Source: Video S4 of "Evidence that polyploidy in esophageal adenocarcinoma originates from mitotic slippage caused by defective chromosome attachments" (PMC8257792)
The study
The authors ask where polyploidy in esophageal adenocarcinoma comes from. They examine cell division in cultured human cell lines from Barrett's esophagus (the pre-cancerous condition) and from esophageal adenocarcinoma, and in patient-derived organoids.

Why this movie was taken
It belongs to a time-lapse set following chromosomes in living cells of three lines (CPA, FLO and JH-Eso-Ad1). This one is of JH-Eso-Ad1, a near-tetraploid, p53-deficient human esophageal adenocarcinoma line. Apart from the dye, no drug treatment is described for the filming. Two panels, same field: left, brightfield (grey); right, DNA labelled with the live dye SiR-DNA (0.5 µM, Cy5 channel, shown in magenta). One image every 5 min, 100 frames; the printed clock runs from 0 to 495 min. The methods do not say what event, if any, 0 min marks. Scale bar 10 µm, printed in the first frame. Playback 5 frames per second. More than one nucleus may be in view.

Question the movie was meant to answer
How do the chromosomes and the shape of the cell change over the recording, and when?

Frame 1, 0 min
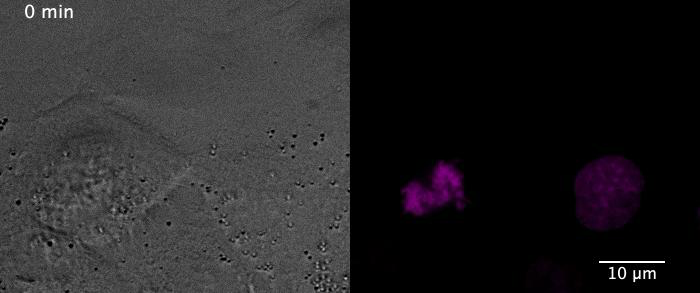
The system is a dividing esophageal adenocarcinoma cell and its chromosomes, carrying nearly four sets instead of two. In a normal mitosis, chromosomes condense, the nuclear envelope breaks down, and spindle microtubules capture the kinetochores and gather the chromosomes into a metaphase plate. The spindle assembly checkpoint holds back anaphase until kinetochores are attached; sister chromatids then separate and an actomyosin ring cleaves the cytoplasm. A cell that leaves mitosis without separating its chromosomes, or fails cleavage, keeps the doubled genome, and without p53 its progeny are less likely to be arrested. SiR-DNA follows the chromosomes and brightfield the cell body, so the recording can test at which step, if any, division goes wrong.

One cell is already in mitosis. Its DNA is compact, bright and ragged, with no smooth nuclear boundary, and chromosomes project from an indented, two-lobed mass rather than lying in a straight plate. This fits prometaphase, probably with chromosomes still congressing, though a tilted or multipolar plate would look similar. How long it has been there is unknown. Brightfield shows granular cytoplasm around the chromosomes and a cell margin extending well beyond. The neighbour is in interphase, its dimmer, evenly stained chromatin enclosed in a smooth, round nucleus about 10 µm across, a useful non-mitotic reference.

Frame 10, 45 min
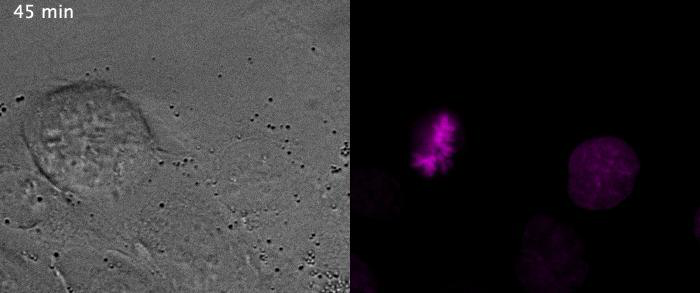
The cell gathers its chromosomes onto a metaphase plate but does not enter anaphase. The two-lobed mass becomes a compact bar by 10 min, which supports prometaphase as the starting stage and shows that the spindle can bring most chromosomes to its equator. The bar persists to 20 min, then is broader and more ragged at 30 and 40 min. At 45 min it is narrower again, but turned and frayed, with chromosomes splayed at one end. The spindle has probably rotated and tilted, since a faint out-of-focus haze flanks the plate; some chromosomes may also be losing alignment, and this view cannot separate the two.

Human cells often start anaphase within tens of minutes of alignment, so this is at most an early delay. The checkpoint is probably still active, though its activity is not labelled. The cell body rounds up, its margin becoming sharply defined, as expected from mitotic cortical tension and reduced adhesion. The neighbour stays in interphase.

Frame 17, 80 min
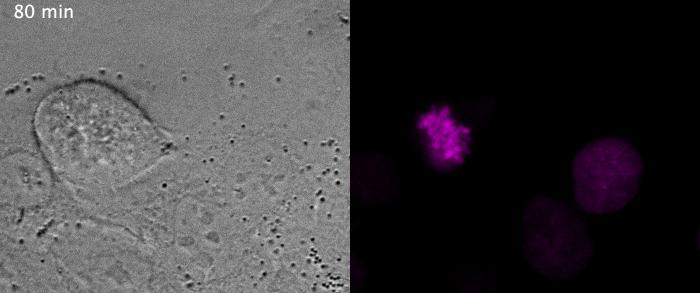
The cell remains held before anaphase, about 70 min after its first clear plate, and no chromosome set separates toward the poles. The plate keeps turning: its tilt reverses between 45 and 80 min, passing through a narrow, nearly upright bar at 60 min with chromosomes splayed at its ends. Dynein pulling on astral microtubules at the cortex probably drives this rotation. From 70 min the plate broadens, and by 80 min it is a shorter, wider cluster of distinct clumps. That could be the plate tipping toward a face-on view, or chromosomes losing alignment; the narrow bar at 60 min favours tilting as at least part of it.

The delay now looks substantial. A few unattached kinetochores among the many chromosomes could sustain the checkpoint. Strong illumination can prolong mitosis in other human cells (PMC10620154), but SiR-DNA imaging did not lengthen the time to anaphase in four other human lines (PMC10509460), so the dye alone is a less obvious cause. The cell body has a sharper, rounded margin but tapers to one remaining attachment, and shows no cleavage furrow. The neighbours stay in interphase.

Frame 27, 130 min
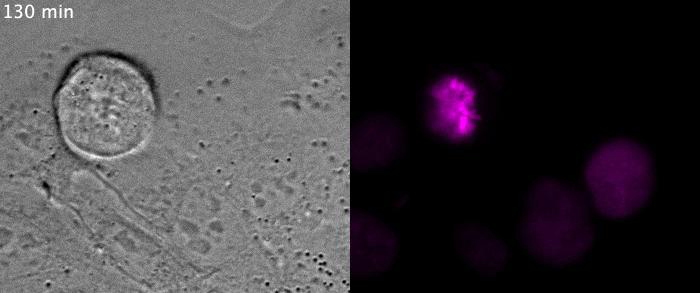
The cell is still held before anaphase, now about 120 min after its first plate, and it finishes rounding up. The tapered attachment thins by 95 min, is only a small tag at 105 min and is gone by 115 min, leaving a nearly circular, sharply bounded cell with no furrow. Late loss of adhesion combined with actomyosin tension and osmotic pressure probably drives this, so the cortex remains in a mitotic state.

The chromosomes stay condensed in one mass. It is broad and ragged at 90 to 105 min; from 105 min a blurred haze grows on one side, and by 120 min a brighter bar stands beside it. Chromosomes therefore lie at several heights, most simply because the plate tilts inside a rounder, taller cell. At 130 min the mass is broad again with arms projecting from one edge, so scattering through loss of alignment or cohesion, or a multipolar spindle, remains possible. Nothing yet shows two separating sets. The neighbours remain in interphase.

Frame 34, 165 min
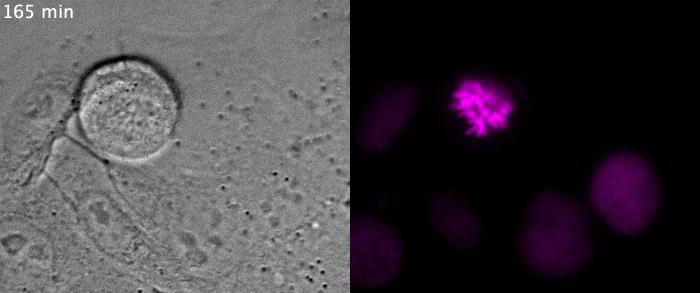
The cell is still held before anaphase, now about 155 min after its first plate, and its chromosomes come round into a more face-on view. At 130 to 140 min they form a ragged band with haze on one side. By 150 to 160 min the haze has given way to a rounded rosette, with condensed arms pointing outward around a dimmer centre. Chromosomes ringing the spindle axis look like this from near a pole, which strengthens the tilting explanation for the earlier broadening. A monopolar spindle can also make a rosette, but the early bar argues that this spindle was bipolar at first.

At 165 min the rosette is more irregular, its arms sharply resolved in separate clusters with gaps between them. This could be further tilting, loss of alignment or cohesion, or a multipolar plate; spindle poles are unlabelled. No two sets move apart.

The cell stays round without a furrow, so its cortex remains mitotic. It shifts slightly, and a small clear pocket, perhaps a bleb or a neighbour's edge, appears where it meets adjacent cells. The neighbours remain in interphase.

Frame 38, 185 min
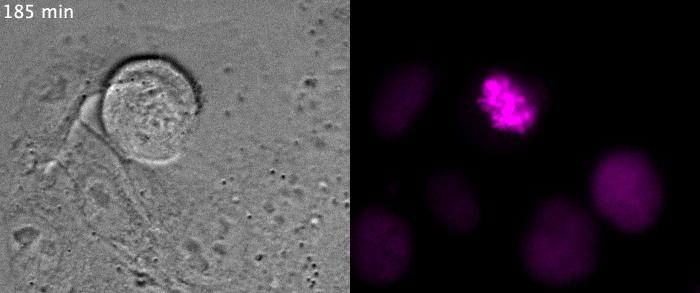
The cell is still held before anaphase, about 175 min after its first plate, and its chromosomes draw back from the open rosette into a denser, oblique band. The gaps between clusters close by 175 min, although condensed arms still project from one side. This return within 10 min fits the spindle tipping back toward a side view, and argues against permanent scattering of the chromosomes. It does not exclude some misaligned or prematurely separated chromatids, because the band remains thicker and more ragged than the early bar.

At 180 min the band looks partly split lengthwise, but by 185 min the strands are again one mass. Anaphase sets would keep moving apart, so this was probably another view of a tilted plate.

The cell stays round and unfurrowed, so its cortex remains mitotic. It moves a few micrometres away from the adjoining cells, and the clear pocket at their contact widens, making a gap or stretched neighbour's edge more likely than a transient bleb. The neighbours remain in interphase.

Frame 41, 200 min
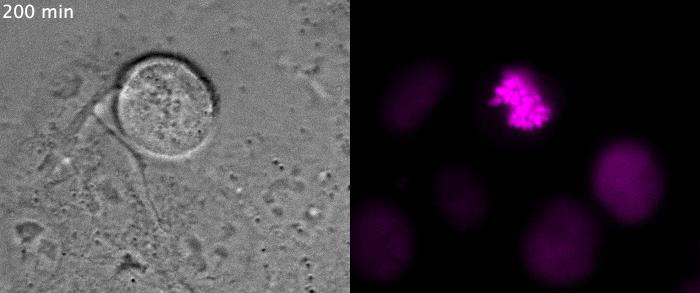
The cell is still held before anaphase, about 190 min after its first plate, and its chromosomes keep rearranging within one connected mass. The band loosens at 190 min, then an indentation deepens on one side, leaving a two-lobed, kidney-shaped mass by 200 min with a few chromosomes projecting beside the notch. The lobes stay joined and do not move apart, so this is not anaphase. A tilted, incomplete ring of chromosomes around a spindle pole would look like this, but so would a plate bent by an extra pole or one losing alignment; tilting alone is now a less complete explanation.

By 200 min the chromosomes look like short, knobbly clumps. Prolonged mitosis is known to over-shorten chromosomes, which may be happening here, although viewing angle could contribute.

The cell stays round and unfurrowed, so its cortex remains mitotic. The pocket at its contact narrows between thin strands, favouring a stretched neighbour's edge. The neighbours stay in interphase.

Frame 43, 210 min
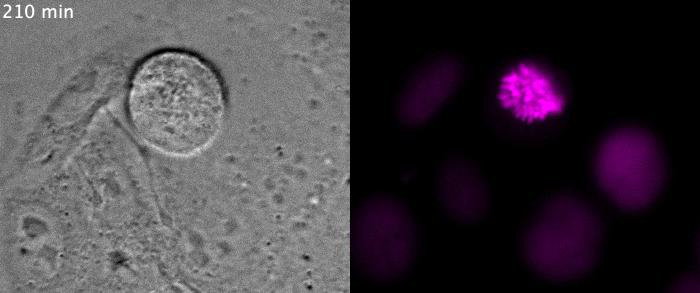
The cell is still held before anaphase, about 200 min after its first plate, and its chromosomes again open into a rounded, face-on array. The notch persists at 205 min, with chromosomes jutting out on either side of it. By 210 min it has filled, leaving a nearly round mass whose condensed arms point outward around small, dimmer gaps, much like the 150 to 160 min rosette.

This quick reversal suggests the notch was a passing arrangement, not a fixed fold around an extra pole, and a bipolar spindle rocking within the round cell again explains much of the change. Chromosomes moving individually could also have filled it, and the centre is less clear than in the earlier rosette, so partial loss of alignment or cohesion remains possible. The arms now resolve as short rods, so the clumps at 200 min were partly a matter of viewing angle.

The cell stays round and unfurrowed, so neither division nor mitotic exit has begun. The neighbours remain in interphase.

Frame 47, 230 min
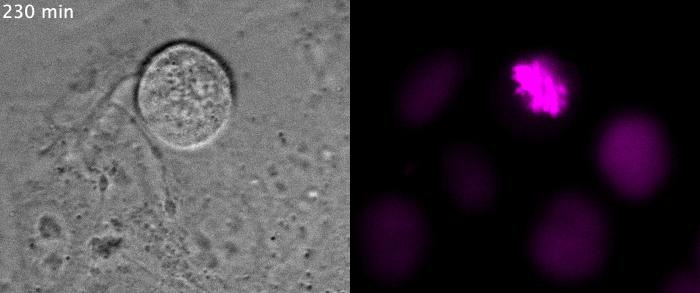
The cell is still held before anaphase, about 220 min after its first plate, and its chromosomes swing between two arrangements within minutes. The rosette draws into a dense band with a ragged edge by 215 min, opens again at 220 min, and at 225 min is a rounded array with a dimmer centre and denser clumps on opposite sides. By 230 min it is a compact band once more, lying more steeply than at 215 min. The clumps rejoin instead of moving apart, so they were not anaphase sets.

Such repeated, reversible changes fit a spindle that still holds most chromosomes together while rocking and turning, probably through astral microtubule pulling. The band remains thicker and more ragged than the early bar, so some misaligned chromosomes or weakened cohesion could coexist with the tilting.

The cell stays round and unfurrowed and its chromosomes condensed, so mitotic exit has not visibly begun. The neighbours remain in interphase.

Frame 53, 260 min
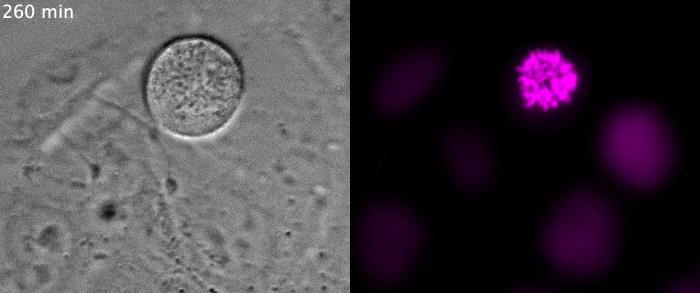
The cell is still held before anaphase, about 250 min after its first plate, but its chromosomes now stay open instead of swinging back to a band. The compact band rounds up by 235 min, and at 240 min condensed arms radiate outward. The array is more irregular at 245 to 250 min, then becomes a nearly circular rosette with a mottled, dimmer interior by 255 to 260 min.

This is the longest rounded phase so far. The spindle has probably settled with a pole toward the viewer, so a bipolar plate is seen face-on. Loss of that plate, through pole collapse into a monopolar spindle or chromosomes scattering as cohesion fails, could look similar. A return to a narrow bar would favour tilting; in this orientation, early anaphase could be hard to see.

The cell remains round and unfurrowed, and edges farther from its neighbour as the pocket between them stretches open. The neighbours remain in interphase.

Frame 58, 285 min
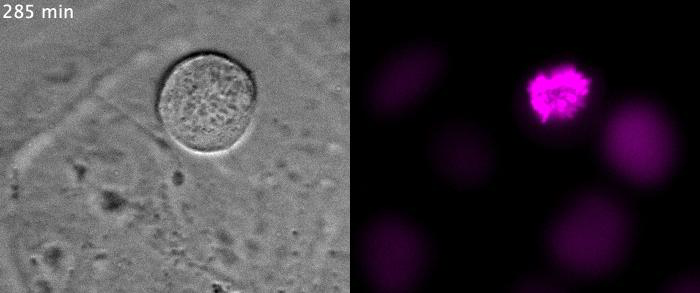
The cell is still held before anaphase, about 275 min after its first plate, and its chromosomes leave the long face-on phase as one connected array. The rosette keeps its dimmer centre at 265 min, flattens from 270 min with arms projecting from one side, and by 280 min is a compact, oblique oval around a narrow, dim slit. A ring of chromosomes seen at an angle would foreshorten this way, so the spindle has probably tipped partly back toward a side view.

This supports tilting over permanent scattering, but only in part: the array never narrows to a bar, and by 285 min it is broader and uneven again, with a notch on one edge and a chromosome cluster jutting from another. A curved monopolar array or some misaligned chromosomes could still contribute.

The bright strands on either side of the slit do not move apart, and the cell stays round and unfurrowed, so neither anaphase nor mitotic exit is visible. The neighbours remain in interphase.

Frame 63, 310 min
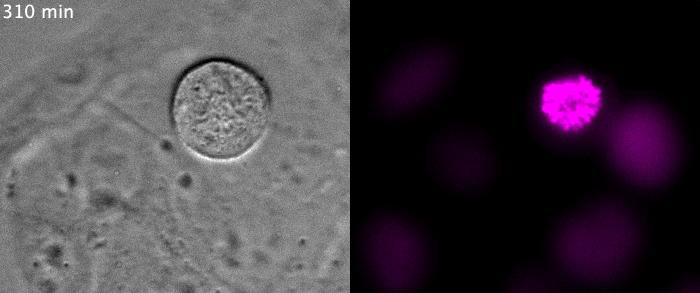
The cell is still held before anaphase, about 300 min after its first plate, and its chromosomes settle back into a rounded, face-on array. At 290 to 295 min they fan out from one side around a dim, oblique slit, and at 300 min the outline is lobed, with indentations between the clumps. By 305 to 310 min these have closed, leaving a nearly circular rosette with short arms pointing outward around a small, dimmer centre. The lobes never move apart, so they were not separating sets.

The chromosomes thus still behave as one mass held by a spindle, probably viewed near a pole. But no narrow bar has returned since the steep band at 230 min, so simple rocking is less well tested than before; pole collapse, an extra pole or partial loss of cohesion remains possible.

The cell stays round and unfurrowed, its chromosomes condensed, so mitotic exit is not visible. It drifts a little further from the strand at its neighbour's edge, consistent with weak adhesion. The neighbours remain in interphase.

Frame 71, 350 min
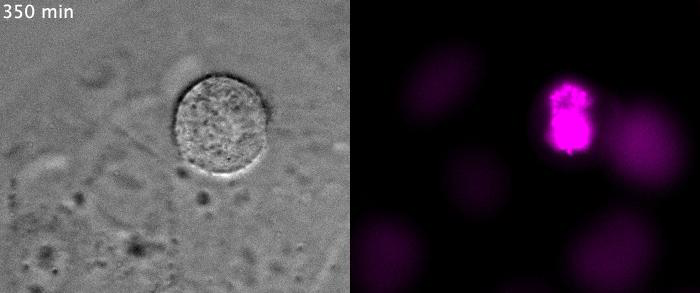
The cell may be starting anaphase, about 340 min after its first plate. The chromosomes stay in a rosette with a small, dim centre until 330 min, then pack by 335 min into a smaller, denser mass with few projecting arms. This mass lengthens by 345 min, and by 350 min a waist divides it into a dense cluster and a smaller, looser one with a dim centre, still touching.

If the checkpoint has been satisfied or has slipped, separase would cleave cohesin and spindle forces would pull two sets apart; a tilted spindle could make equal sets look unequal, one sharper or more overlapped than the other. But earlier lobes rejoined, so a bent plate or chromosomes separating through cohesion fatigue remain possible. Continued separation would support anaphase.

The cell stays nearly round. Slight flattening on one side is not yet a clear furrow, so cytokinesis cannot be called. The neighbours remain in interphase.

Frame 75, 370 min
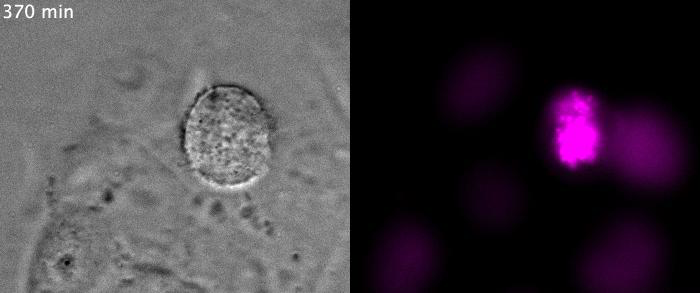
The cell appears to attempt anaphase and then stall. Its chromosomes stretch from about 9 µm long at 345 min to nearly 12 µm at 365 min, beyond any earlier plate here (about 10 µm), with the two cluster centres 5 to 6 µm apart. Tilting cannot make a plate longer than its own diameter. The cell lengthens along the same axis, from almost round at 350 min to about 15 by 13 µm at 360 min, as an elongating spindle would do.

Yet the clusters never come apart. The waist is clearest at 360 min, where the bridge between them dims and narrows, but chromatin still spans it. One end blurs by 365 min, and by 370 min the waist fills and the column shortens slightly. In the study's CPA cell, sets about 5.6 µm apart are already flanked by a furrow and keep parting over the next 5 min; here no furrow forms.

Sister sets may have begun to part while still linked. Uncleaved cohesin or tangled chromatids could link them, and illuminated SiR-DNA can itself tangle chromatids and block anaphase spindle elongation (PMC10509460). Cohesion fatigue without true anaphase also fits, since one cluster looks smaller and chromosomes can scatter 44 to 360 min after nuclear envelope breakdown (PMC3149067). The chromosomes stay condensed, and the neighbours remain in interphase.

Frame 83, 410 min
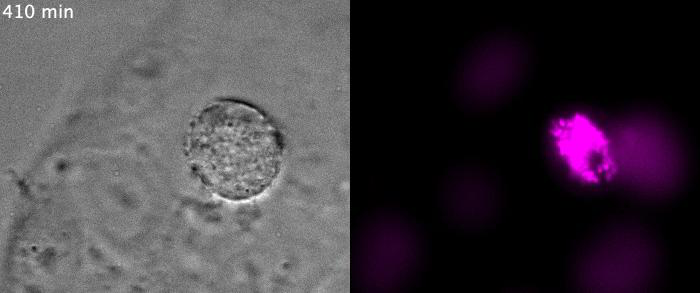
The cell's apparent anaphase attempt fails: the two clusters, about 5 µm apart for half an hour, merge again about 400 min after the first plate. A waist reappears at 375 min and the dim, loose end comes back into focus by 385 min, so those chromosomes had mostly shifted in height rather than been lost. The mass is still a gapped column about 11 µm long at 395 to 400 min; by 410 min its waist is gone, leaving a dense, broader oval only slightly shorter.

A completed anaphase would not reverse like this. A blocked one could, if chromatids stay linked while the spindle shortens or tips; chromosomes scattered by cohesion fatigue could also be gathered again. The merging therefore shows that segregation failed, but not which process failed.

The mass does not regain an even plate or rosette. A dim hole opens near one end at 405 to 410 min, edged by small, dot-like pieces, with more at the opposite end. The hole may be chromosomes curving around an extra or displaced spindle pole; the pieces could be over-shortened chromosomes or single chromatids, which SiR-DNA alone cannot distinguish.

The cell stays oval through 385 min and begins to round again by 410 min, without a furrow. Small beads stud its margin, perhaps blebs or remnants of adhesion. The neighbours remain in interphase.

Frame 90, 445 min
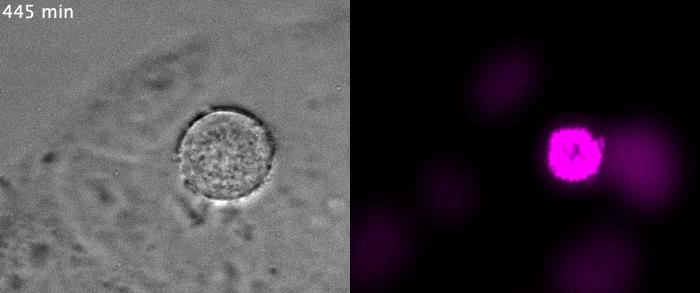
The cell is still in mitosis, about 435 min after its first plate, and it regathers its chromosomes into a ring. The mass shortens from nearly 11 µm at 410 min to about 9 µm by 425 to 430 min, back to the span of the earlier rosettes. The dot-like pieces dwindle but remain at both ends until 425 min; by 430 min most are drawn into one dense mass. A dim centre opens by 435 to 440 min, and by 445 min the array is nearly circular, with one small cluster projecting on the side facing the neighbour's nucleus.

Microtubules therefore probably still hold and move most chromosomes, around a spindle seen near a pole. A monopolar spindle would also make such a ring, and regathering does not tell whether the pieces were whole chromosomes or freed chromatids.

The ring's edge is smoother than in earlier rosettes, perhaps from chromosome over-shortening or packing. Early mitotic slippage is possible, but decondensing DNA should spread, and this mass contracts with a sharp edge and no nuclear envelope-like boundary; its brightness is saturated and cannot be used. The cell loses its oval shape and is nearly circular by 445 min, without a furrow. The neighbours stay in interphase.

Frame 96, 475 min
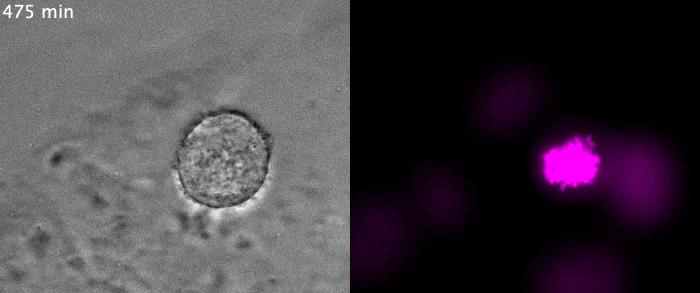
The cell is still in mitosis without segregated chromosomes, about 465 min after its first plate, and its chromosome ring closes into a dense, disordered mass. The dim centre shifts to one side at 450 to 455 min and has almost filled by 460 min. The outline becomes lobed at 465 min, then shortens to a broad oval by 470 min, with a few small pieces standing off on the side nearest the neighbour's nucleus. By 475 min those pieces lie closer to the mass, and another projects from the opposite edge.

A ring tipping partly toward a side view would fill and foreshorten this way, so the spindle is probably still turning, with some chromosomes poorly aligned at its edge. Chromatids freed by cohesion fatigue, or a collapsed spindle, remain possible.

The pieces drifting at the edge could accompany early slippage, but the mass becomes slightly smaller and stays sharp and ragged, whereas a re-forming nucleus should spread, smooth and decondense. Saturated signal hides any early dimming. The cell stays round and unfurrowed, and the neighbours remain in interphase.

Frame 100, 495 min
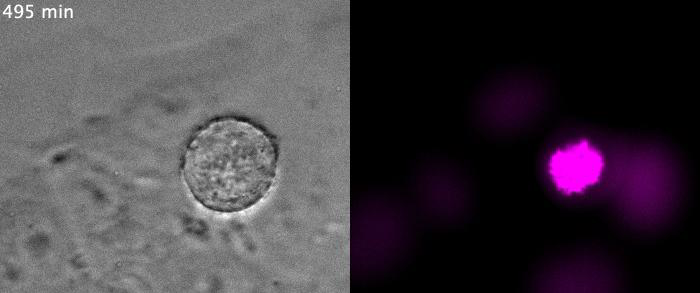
The cell reaches the end of the recording still in mitosis, about 485 min after its first plate, and draws its outlying chromosomes back into one mass. At 480 min small pieces stand off along one side of an oblique mass, the most dispersed they look in this stretch. By 485 min they are mostly rejoined as projecting arms, and by 495 min the mass is rounder and more compact, with only short projections. Microtubules probably still pull these chromosomes in, although a tilting array could also hide them; the saturated signal conceals any dim centre.

The authors' legend reads this cell as failing after an initial anaphase attempt, its chromosomes then drifting and decondensing, as in mitotic slippage. Some drift is visible, but decondensation is not: the DNA still covers about 55 µm² with a sharp edge, whereas in their FLO cell read the same way it spreads to roughly twice its earlier area and blurs. Slippage may therefore be starting, but no nucleus re-forms, and no marked blebbing points to death. The cell stays nearly round and unfurrowed.

The movie therefore shows early alignment, late rounding, hours of unstable chromosome arrangement, a stretch that looks like a stalled anaphase, and regathering without segregation. It does not show whether the cell later divides, dies or exits with a doubled genome, nor whether checkpoint signalling, cohesion loss or imaging stress sustains the arrest.

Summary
A mitotic cell condenses its chromosomes, aligns them on a spindle and normally separates them once the spindle assembly checkpoint is satisfied. This near-tetraploid cell starts in apparent prometaphase (0 min) and forms a compact plate by 10 min, so its spindle can gather most chromosomes. The plate then turns and frays. The cell rounds up slowly, losing its last visible attachment by 115 min. From about 150 to 345 min its chromosomes alternate between rosettes and denser bands or ovals, probably because the spindle rocks, perhaps with some misalignment. At 350 min a waist appears, and by 360 to 365 min the chromosomes stretch to nearly 12 µm, longer than any earlier plate, while the cell lengthens along the same axis. This looks like an anaphase attempt, but the clusters stay joined, no furrow forms, and they merge by 410 min. They gather into a ring by 445 min and a dense mass by 495 min, in a cell that is round again and still mitotic about 485 min after its first plate. Its neighbours stay in interphase. A sustained checkpoint probably explains the long delay, but it is unmeasured.

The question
The movie answers this partly. It shows the sequence clearly: a lobed prometaphase mass (0 min), a plate (10 to 20 min), rounding and detachment (45 to 115 min), rosettes (for example 260 min), a stretched column in an oval cell (355 to 400 min) and a compact mass in a round cell (495 min). No lasting separation, furrow or re-formed nucleus appears, so the cell spends at least 495 min in mitosis. The authors read it as a failed anaphase followed by chromosome drift and decondensation, that is, slippage. The stretch supports the attempt and some drift is visible, but the DNA does not measurably spread or lose its sharp edge before the recording ends, as it does in their slipping FLO cell. Polyploidy is therefore not shown arising here. One view cannot separate tilting from misalignment, cohesion loss or abnormal spindle poles.

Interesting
1. The plate forms by 10 min, but rounding finishes only at about 115 min. In other cells CDK1–cyclin B1 drives adhesion disassembly at mitotic entry (PMC9106588); here it may lag behind chromosome alignment. The timing is clear, the cause uncertain. Film labelled focal adhesions and myosin, and compare many cells.

2. Chromosome arrays open and close within 5 to 10 minutes, including bar-like bands until 230 min. The spindle may keep rocking without stable cortical anchoring. Partial cohesion loss is the main rival: in arrested HeLa cells, full spindle rotation followed chromosome scattering, while cells that kept their plates rocked mildly at most (PMC3149067). Image tubulin, centrosomes and kinetochores in three dimensions, then perturb dynein's cortical anchoring or strengthen cohesion.

3. Two clusters pull to 5 to 6 µm apart by 360 min, then merge by 410 min, as the cell lengthens and rounds again. The reversal is clear; the mechanism is a guess: a stalled anaphase with linked chromatids, or cohesion fatigue followed by recapture. Illuminated SiR-DNA causes severe anaphase bridges in other human lines, though less often with 5-min imaging (PMC10509460), so the label could contribute to the block. Track paired sister kinetochores, centrosomes and cyclin B1, and repeat with a histone label and less light.

